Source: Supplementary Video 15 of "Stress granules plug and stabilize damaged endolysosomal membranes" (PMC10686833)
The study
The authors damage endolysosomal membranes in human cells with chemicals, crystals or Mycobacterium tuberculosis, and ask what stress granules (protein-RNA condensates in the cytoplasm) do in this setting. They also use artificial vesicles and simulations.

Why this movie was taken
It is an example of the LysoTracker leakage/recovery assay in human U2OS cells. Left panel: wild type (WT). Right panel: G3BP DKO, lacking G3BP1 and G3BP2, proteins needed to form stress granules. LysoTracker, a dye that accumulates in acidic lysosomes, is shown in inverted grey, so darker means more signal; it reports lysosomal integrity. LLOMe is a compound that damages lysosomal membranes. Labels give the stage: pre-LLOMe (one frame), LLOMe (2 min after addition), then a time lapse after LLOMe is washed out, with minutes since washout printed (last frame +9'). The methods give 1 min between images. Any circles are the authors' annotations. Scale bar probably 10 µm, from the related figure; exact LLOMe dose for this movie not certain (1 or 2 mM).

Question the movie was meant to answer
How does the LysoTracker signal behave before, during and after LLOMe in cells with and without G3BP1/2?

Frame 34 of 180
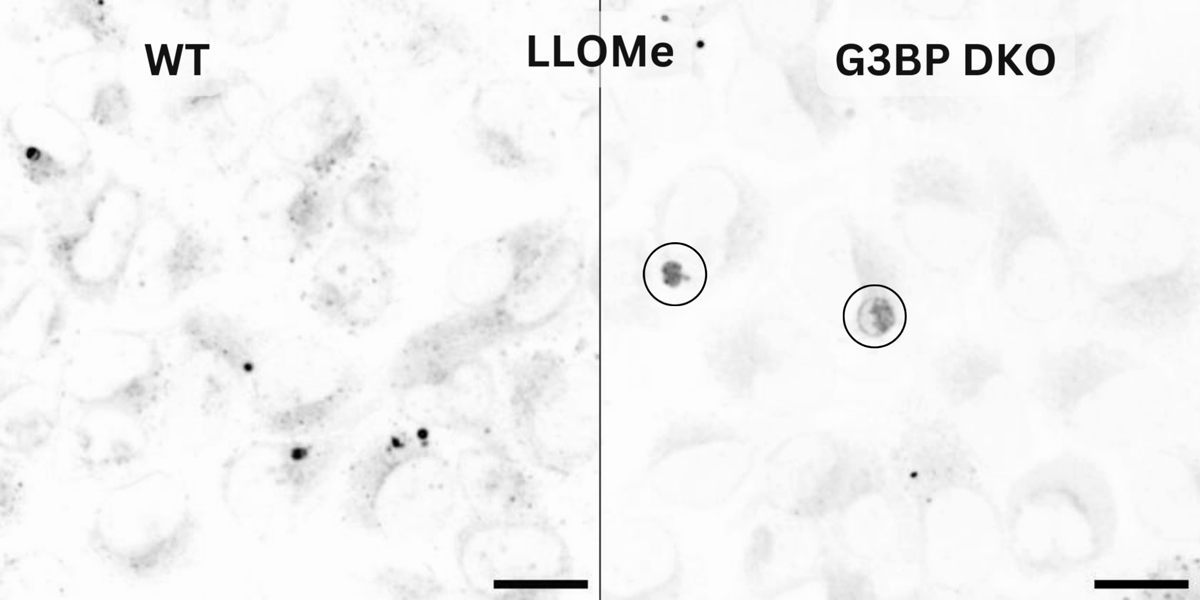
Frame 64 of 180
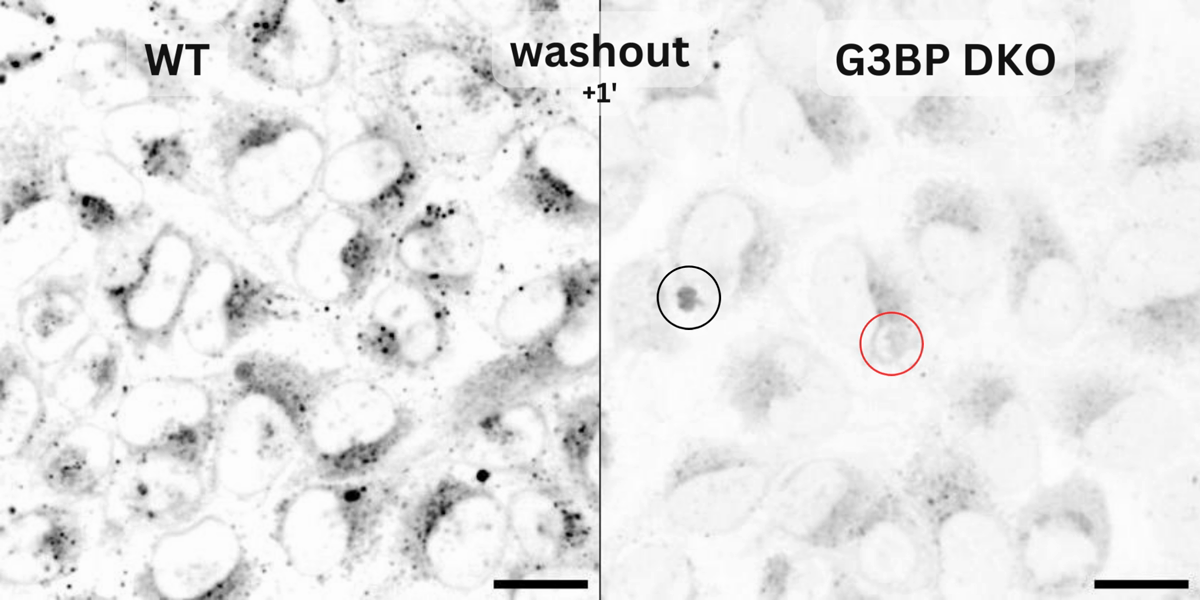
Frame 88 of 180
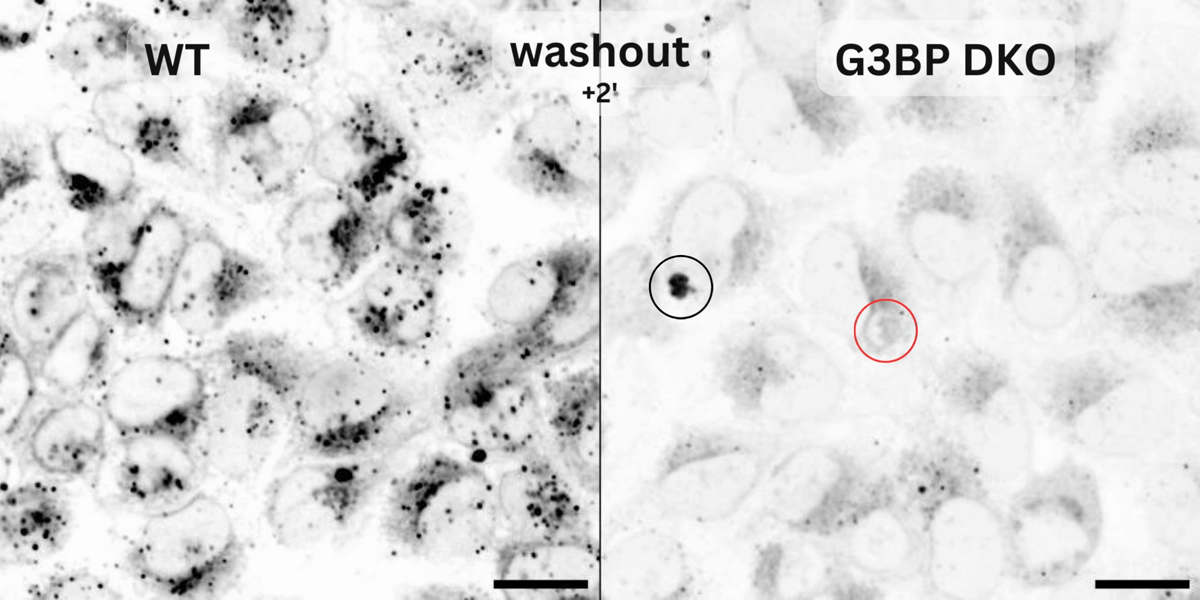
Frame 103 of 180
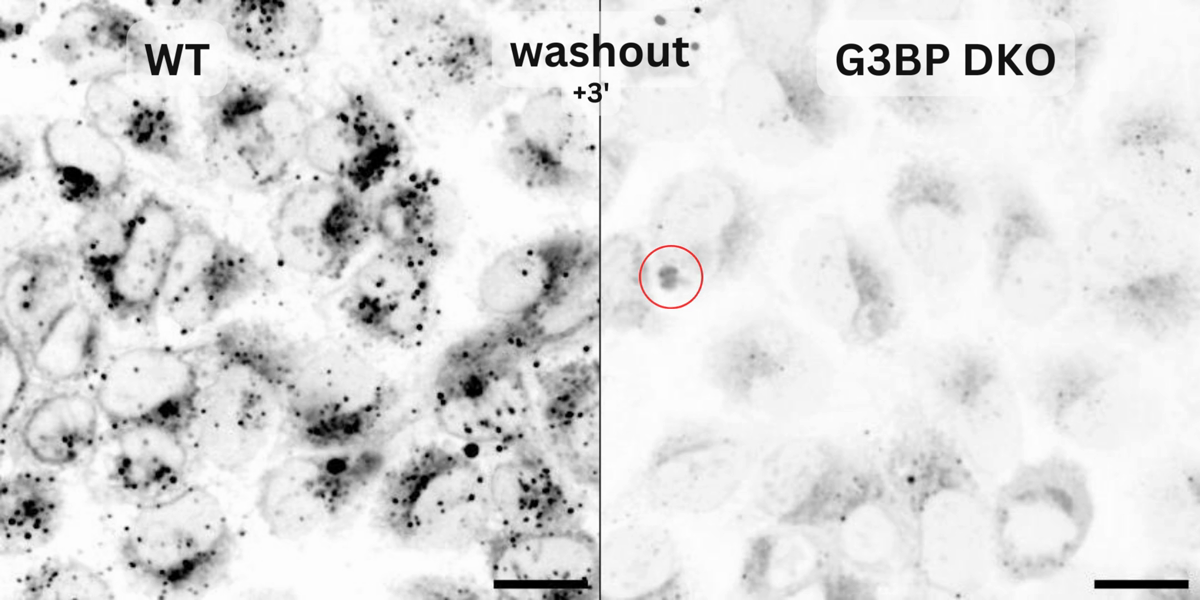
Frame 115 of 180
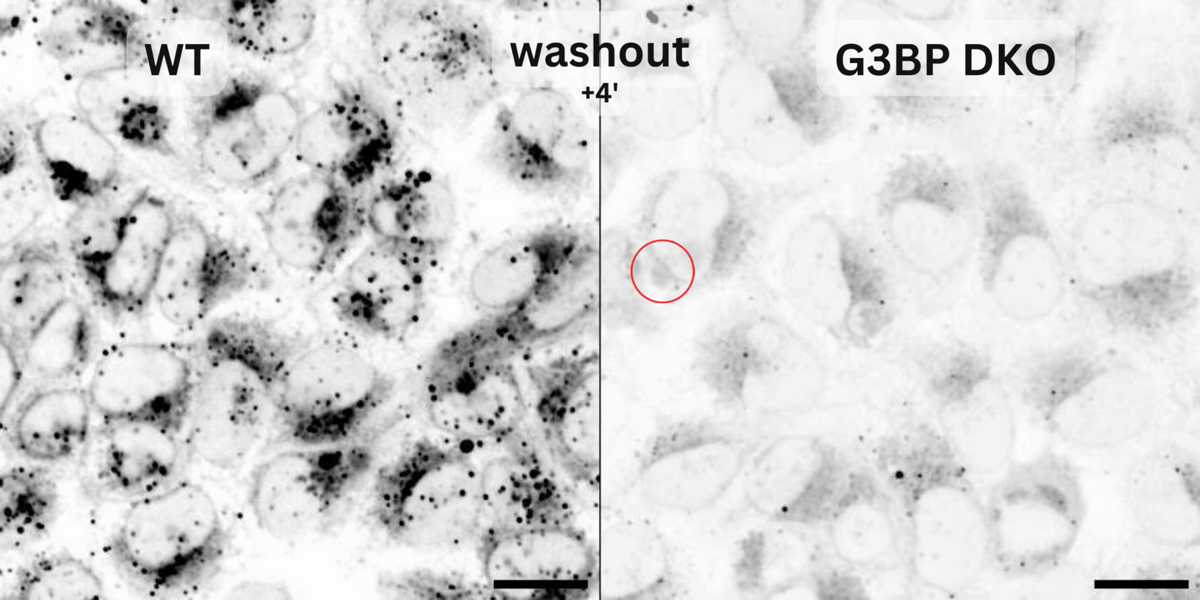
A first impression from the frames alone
A DKO compartment regains LysoTracker, peaks, then loses it for good. Seen: this body keeps some dye in LLOMe, is paler at +1', darkens to a maximum around +2', pales at +3' and is nearly gone by +4'30". It keeps fading at +3'30"-+4', when neighbouring nuclear rims are sharp. Known: holding dye needs pumping to outrun the leak. Inference: without G3BP1/2 some compartments may seal provisionally and then fail, so the defect could lie in the stability of the seal and not only in starting repair. The body looks lobed, so several lysosomes failing together is also possible. It is one object, and it could leave focus on its own.

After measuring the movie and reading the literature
A damaged lysosome body brightens, then goes dark
In cells lacking two stress-granule proteins, one of three bodies that kept acid-seeking dye through the membrane-damaging drug brightened after the drug was removed, partly an effect of focus, and then lost nearly all its dye, a loss the authors had already circled.

What could not be tested comes first. There is no z-stack, no marker of sealing and no rescue, the WT panel is near saturation, and no other movie of the paper, by legend, has this assay (one opened: none). The WT control I could run gave no answer: of 5 surviving WT objects none shows a clear rise and permanent loss, but a rise would be invisible in them.

Lysosomes hold LysoTracker only while acidic. LLOMe empties nearly all of them. In the DKO panel three bodies stay clearly dark; the authors circle two. Only one of the three brightens and then darkens for good. The other circled body simply drops, and a small punctum dips, refills and stays.

The trace of the one body is real in the pixels: 135 in LLOMe, then 105, 152, at least 227, 179, 101, 76, 50 and 36 from +1' to +4'30". The rise is the weaker half. Perinuclear signal, puncta number and sharpness all peak at +2', and the surviving punctum climbs on the same schedule. Relative to its own cell the body still gains, from 2.1 to 3.5, so some of the rise is probably its own; the size is uncertain.

The fall is firmer. Images whose local surroundings look most alike were compared. At +3' and +4'30" the body reads 101 and 36; at +2', +3'30" and +4' it reads 227, 76 and 50, while its own cell stays about level. One further pair did not match and was dropped. The outline holds until +3', then blurs, and a pale remnant stays in place. Loss of dye is therefore likelier than loss of focus, which is not excluded.

The cause is inferred. Washout medium carries fresh LysoTracker, so a resistant compartment could reload and fail late. The first reader's 'provisional seal' adds a step that nothing here shows: the body was never seen empty.

The authors already report the loss as suggestive of continuous leakage and poor repair. Their reply and Extended Data Fig. 8f already propose membrane instability without stress granules. Their LysoTracker plots show end points only, and I found no mention of the brightening. The nearest opened paper, PMC11698090, saw single lysosomes waver in pH before permanent collapse under LLOMe with G3BP not deleted. What remains new is one example after washout in DKO cells.

Verdict: loss real and annotated in the source; brightening partly real, inflated by focus; unstable seal untested, n = 1.

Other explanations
1. Provisional seal that later fails (first reader), about 15%. For: +1' and +1'30" match in local background (0.93) and sharpness, yet the body rises 44% and its cell 13%. Against: no marker of sealing; the body was never seen empty; the surviving punctum rises about 1.5- to 1.8-fold in the same step.
2. Focus artefact for the whole trace, about 10%. For: the peak is on the sharpest image of +1' to +3', the body is almost equal at +1' and +3', and focus shifts from +3'30". Against: both relative focus-matched series fall while the own cell stays level; the outline holds to +3'. No z-stack exists, so it is not excluded.
3. Several lysosomes in a lobed cluster failing together, or fusing with neighbours, about 10%. For: lobes and a tail. No LAMP1 or membrane image to test it.
4. Bleaching or light-induced rupture, about 5%. Against bleaching: neighbours stay level and the body first brightened. Light-induced rupture is untested.

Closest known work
PMC11698090 (opened) is the nearest: under LLOMe, individual lysosomes 'can fluctuate between more neutral to more acid before collapsing and moving permanently to a more alkaline pH', and alkalinizing ones appear to fuse with neighbours. Same: acidity wavers, then is lost for good. Differs: genetic ratiometric pH probe, continuous LLOMe, tens of minutes, G3BP not deleted, no washout. Left as new: one example after washout in G3BP DKO cells.
PMC10686833 (source, opened): the loss of this very object is annotated; the rise is not described.
PMC7224388 (opened): LysoTracker lost within a minute of LLOMe and regained over hours; population counts, no second loss.
PMC10860759, PMC12641112, PMC12865045, PMC7507578 (search listing only): lysosome repair after damage; not opened.

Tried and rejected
WT control, run now: 5 LLOMe-surviving WT objects (threshold 90). Two stay at display saturation in the automatic track; the other three dip (lowest 152, 157, 186), partly because tracks merge with neighbours or slip. None shows an unmistakable rise and permanent loss, but a rise cannot be seen at saturation, and one large WT body shrinks or pales by +9' while another pale WT body darkens late. So WT neither supports nor refutes a G3BP-specific effect.
Focus matching on the whole panel was replaced by a local test; it kept +3'/+4'30" and +2'/+3'30"/+4' but rejected +2'30"/+4'30".
Most DKO entries in the first tracking list were the drawn rings and were discarded. No rise-fall rate is claimed from the 132 small puncta: links unreliable, common peak at +2'. Positions after +4'30" are extrapolated and not used. Untested for lack of data: z-stack, sealing marker, pH-independent luminal dye, light-only control, G3BP1 rescue.

